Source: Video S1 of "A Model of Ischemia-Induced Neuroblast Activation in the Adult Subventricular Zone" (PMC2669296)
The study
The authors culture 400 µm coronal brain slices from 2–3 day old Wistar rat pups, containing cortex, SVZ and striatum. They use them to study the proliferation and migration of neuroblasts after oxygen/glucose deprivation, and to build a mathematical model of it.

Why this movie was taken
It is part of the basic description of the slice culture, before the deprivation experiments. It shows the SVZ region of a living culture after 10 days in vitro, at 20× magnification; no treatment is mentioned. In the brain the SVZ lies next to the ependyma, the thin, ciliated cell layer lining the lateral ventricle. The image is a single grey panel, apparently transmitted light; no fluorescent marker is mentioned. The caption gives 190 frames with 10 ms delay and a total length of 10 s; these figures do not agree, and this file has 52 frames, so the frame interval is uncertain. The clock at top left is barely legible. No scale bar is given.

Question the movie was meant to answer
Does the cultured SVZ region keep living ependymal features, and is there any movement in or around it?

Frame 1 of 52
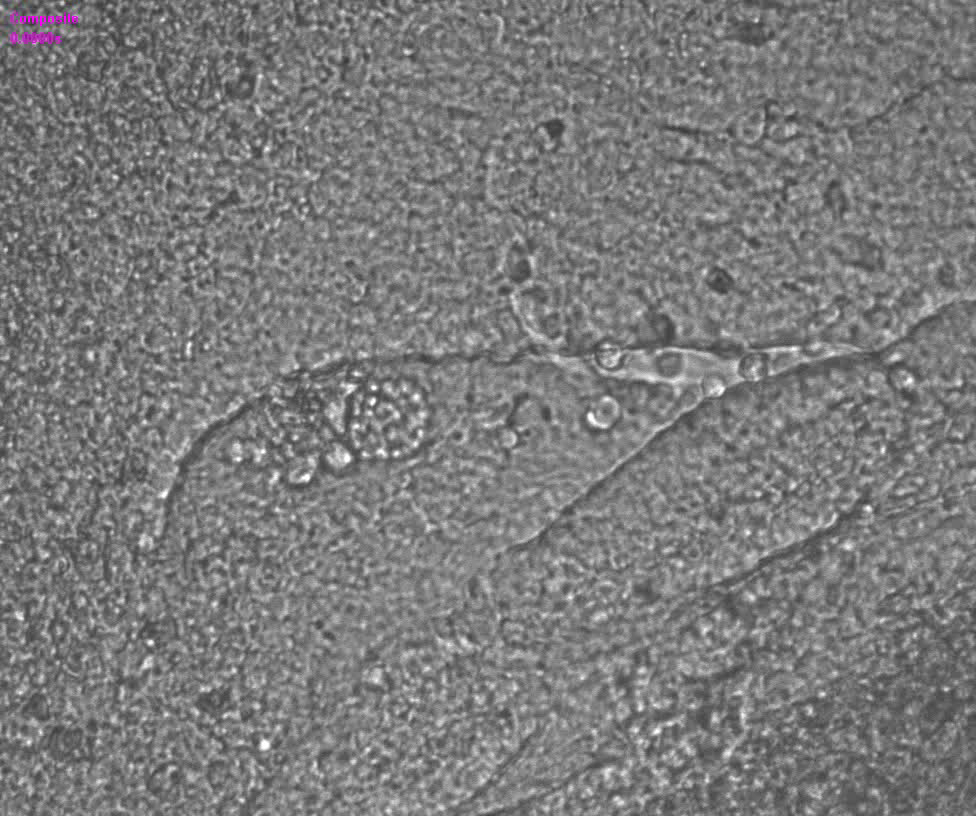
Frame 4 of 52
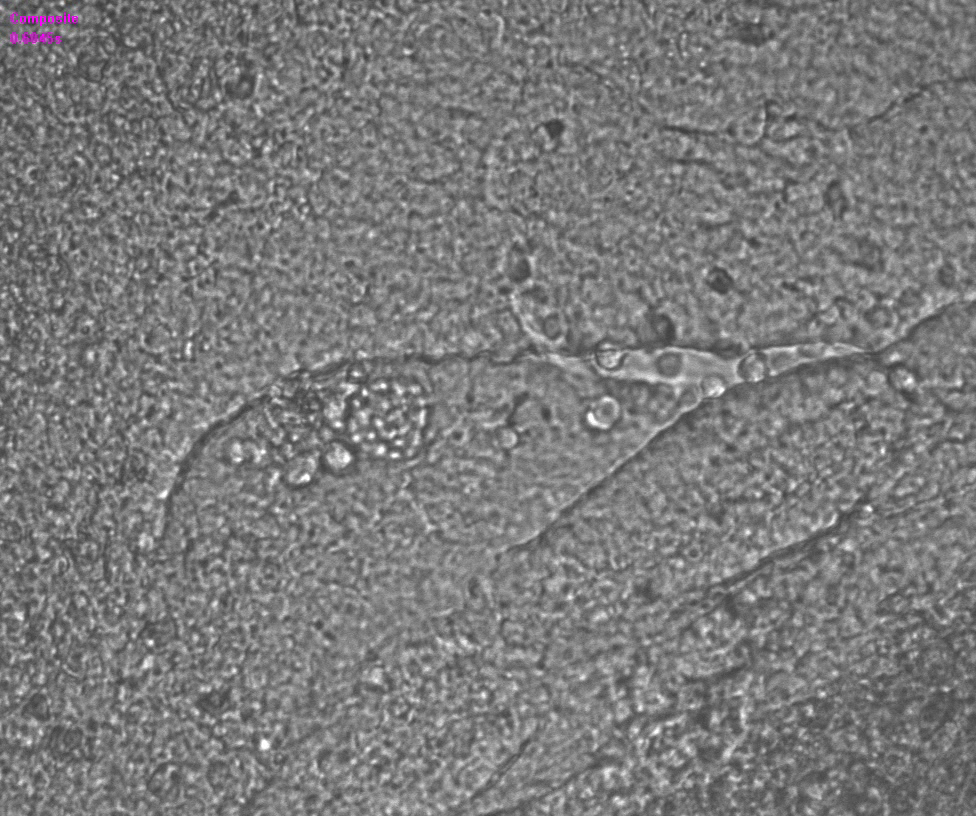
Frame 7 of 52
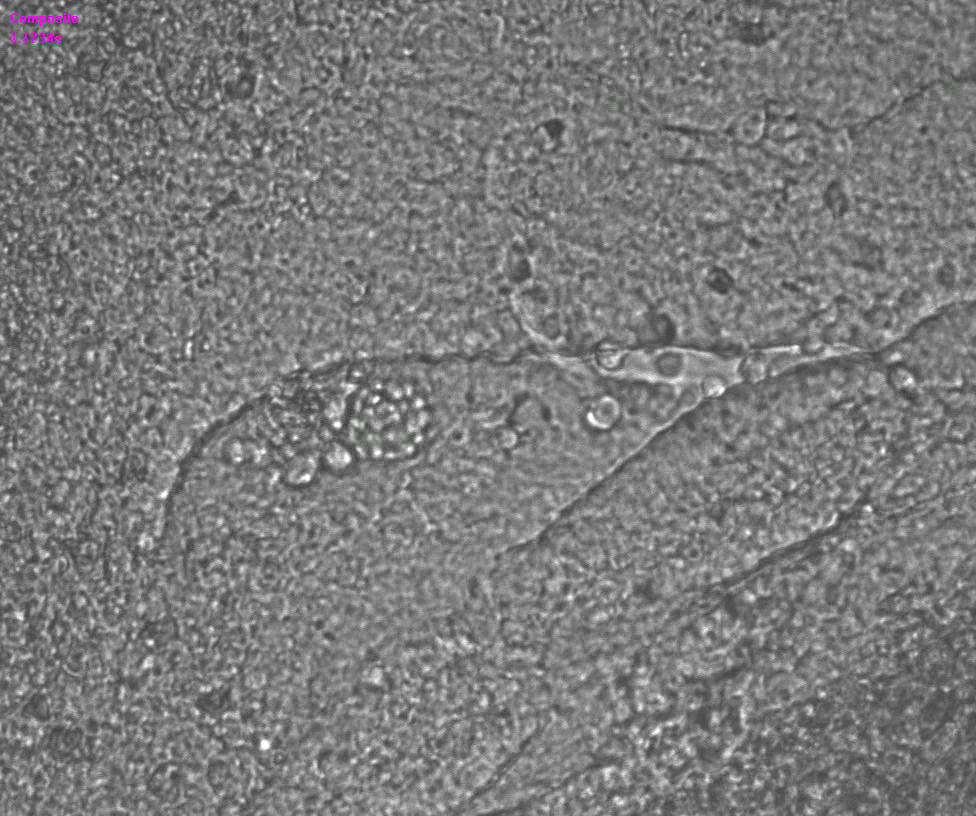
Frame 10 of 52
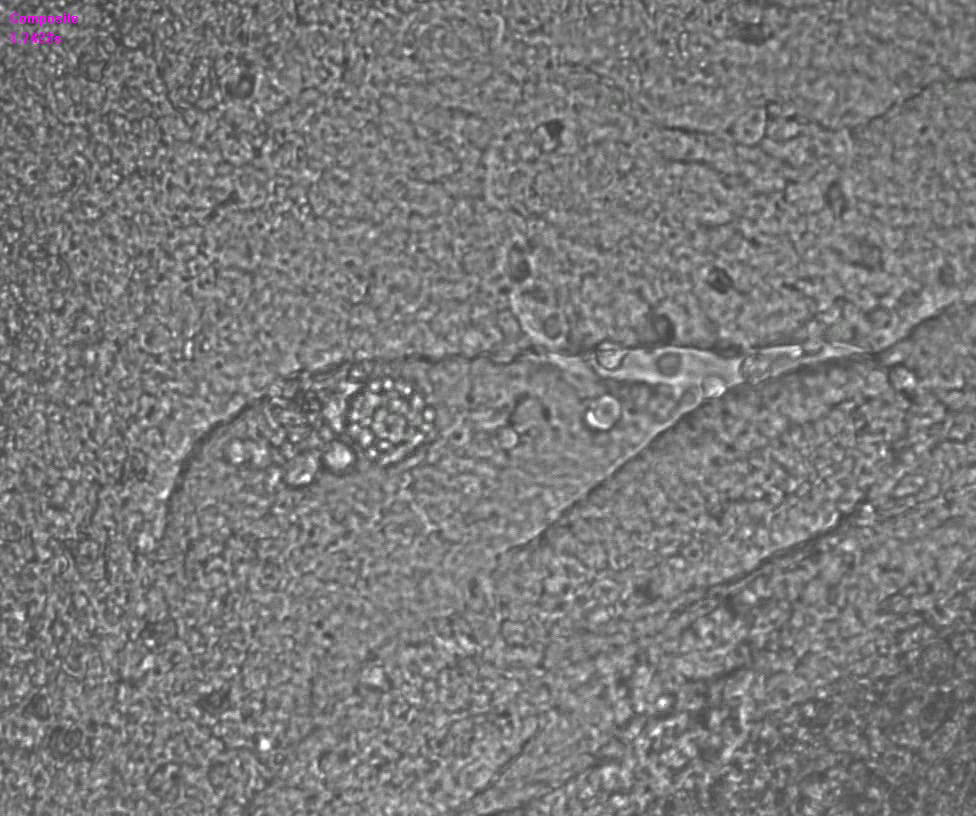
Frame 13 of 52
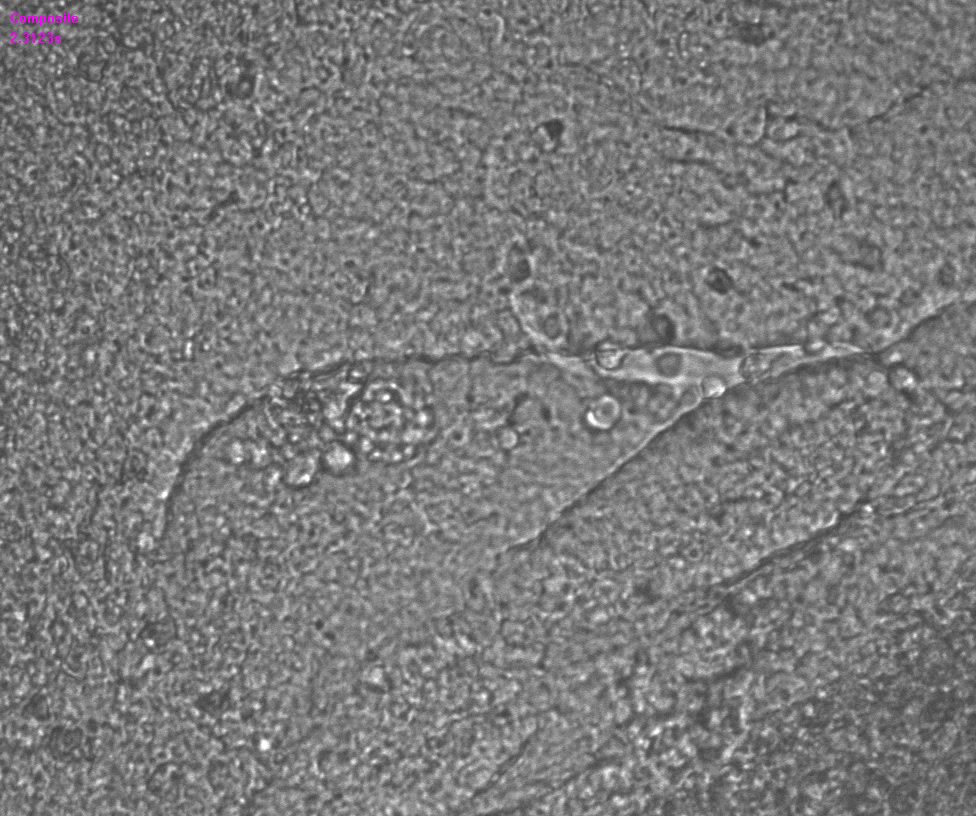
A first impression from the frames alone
A stiff cell cluster spins in place throughout the clip inside 10-day cultured SVZ tissue. Seen: outline and bead pattern turn together, clockwise on the slowest reading, for about eight and a half turns at roughly 1.15 s each, and the same views return (frames 2, 27, 33; frames 16, 36). Known: at this scale viscosity stops a body almost at once when the drive stops, so the motion needs continuous power. Tissue rotations driven by crawling cells take far longer than a second per turn. Inferred: beating motile cilia, on the cluster or on the pocket wall, are the likeliest motor. This would be evidence of working ependyma-type cilia after 10 days in culture, although no cilium is resolved and the background mentions no spinning body.

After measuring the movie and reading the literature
Droplet-filled body spins steadily in cultured brain slice
In one ten-day-old culture of newborn rat brain, a round droplet-filled body under a curved tissue border turned in place like a solid wheel about once every 1.15 seconds; beating cilia are the likeliest motor, but none can be seen.

The cause of this motion is not tested and cannot be tested in this file: no cilium is resolved, the camera is too slow for a beat, and there is no stain, inhibitor or fixed control. What is seen is the motion of one body in one movie.

Ependymal cells line the lateral ventricle, and their cilia move fluid. In this ten-day slice culture a rounded body full of bright droplets sits under a curved border beside a similar, still cluster. The first reader said it spins as one stiff piece throughout the clip. It does. Matching each frame to the next gives a turn of about 60 degrees in 51 of 51 intervals, 8.47 turns in all. The clock is legible, about 0.19 s per frame, so a turn takes about 1.15 s. Inner and outer rings turn together. Mirror-image matching, which should fail, does: 50 of 51 intervals beat its best score. Summed steps agree with direct matching in 1275 of 1326 frame pairs, and the reader's repeated views return at 0.90-0.96. Tissue elsewhere gives zero. Speed and direction are less certain. Low blur favours the slow clockwise reading if exposure was 10 ms, but the one unequal interval did not support it.

Beating cilia remain the likeliest motor, about 0.8. Viscosity would stop the body at once without drive, and crawling cells are far too slow. Flicker peaks on two of five traced borders, and a particle darts in a cleft. Against this, the border directly over the body flickers only weakly, three bright spots show no consistent circling, and a second round cell does not measurably rotate. So neither wall cilia nor swirling flow is shown at the body; cilia on the body are equally possible. "Cell cluster" is unproven too. Speed depends on the body's angle, with the same phase in both halves of the clip, as an uneven body in an uneven pocket might give.

The paper already cites this video for ciliated cell activity with microfluxes, as evidence that the culture keeps ciliated ependyma. It does not describe the spinning body in the passages read, nor do Figures 1-4, S1 and S2 show it. The nearest opened paper shows nasal spheroids spun by their own cilia (PMC5364668); rat ependymal explants beat for two weeks (PMC10442439). Ten searches found no printed spinning body in an SVZ slice. This is one well-measured example of a known kind; the other movies are simulations.

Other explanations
1. Free-living ciliate or other motile contaminant. For: it would be a round granular spinning body. Against: it stays within about 1.3 px of its centre and looks like the still granular cluster beside it (by eye). About 0.06.

2. Outside flow or stage vibration. Against: sampled frames are still to within 0.05 px, and motion is local. No perfusion is described for the slices in the passages read. About 0.04.

3. Crawling or actomyosin rotation. Against: one turn per 1.15 s is far faster than known tissue rotation (established knowledge). About 0.03.

4. Streaming inside a fixed cell. Against: five rings from r = 6 to 46 px turn together. About 0.03.

5. Artefact of drift, splicing or compression. Against: other centres give zero, mirror matching fails, 1275 of 1326 pairs close. Below 0.01. The remainder is unknown.

Separate questions. Aliasing: a faster or anticlockwise spin, about 0.1; little blur speaks against it, but exposure is inferred and the first interval did not help. One cell or a cluster: open, since there is no scale bar and no cell borders are seen.

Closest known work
Nearest: PMC5364668 (opened). Healthy nasal epithelial spheroids spin around their own axis by their own cilia. Same: cilia-driven spin of a compact body. Differs: airway, free in medium, cilia established. Left as new: one measured case of a body spinning inside a ten-day SVZ slice, with the motor unproven.

PMC2669296 (source, opened): same movie, reported as ciliated cell activity with microfluxes; no spinning body described.

PMC10442439 (opened): rat brain-wall explants with ependymal cilia beating for 1-14 days. Same tissue and survival; no spinning body in the passages read.

PMC11870595 (opened): straight and curved local microflows over lateral ventricle ependyma; beads, no trapped body.

PMC8647008 (opened): mucus spin in airway organoids, absent in patients with ciliary defects.

PMC9089294 (opened): airway organoids classed as motile when cilia move them.

PMC10800557 (opened, passages): ependyma history, including supraependymal macrophages; no spinning cell found.

PMC2791093, PMC3555703 (abstracts only): ependymal beat frequency in ventricle or slices.

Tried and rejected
Circling spots as a sign of swirl: 3 of 3 spots have no consistent sense, so my earlier word "circling" is withdrawn. Second round cell at x756,y369: no consistent step (mean peak 0.15). Cilia band on the wall by the body: the curved border is only weakly raised, and clear on-border peaks occur in 2 of 5 borders, both elsewhere. Flicker patch left of the body: not separable from the body's own light. First clock interval as an aliasing test: predicted about 70 deg, found 48, not decisive and slightly against. Shuffle control: same correlation height (0.59 against 0.61), so mirror matching and pair closure were used instead. Rim gradient ratio (0.80): not used, since the ring-shaped outline lowers it. Fixed-centre bias as the source of speed variation: rejected, it stays with a free centre. Drift, duplicate frames and compression: excluded as causes.

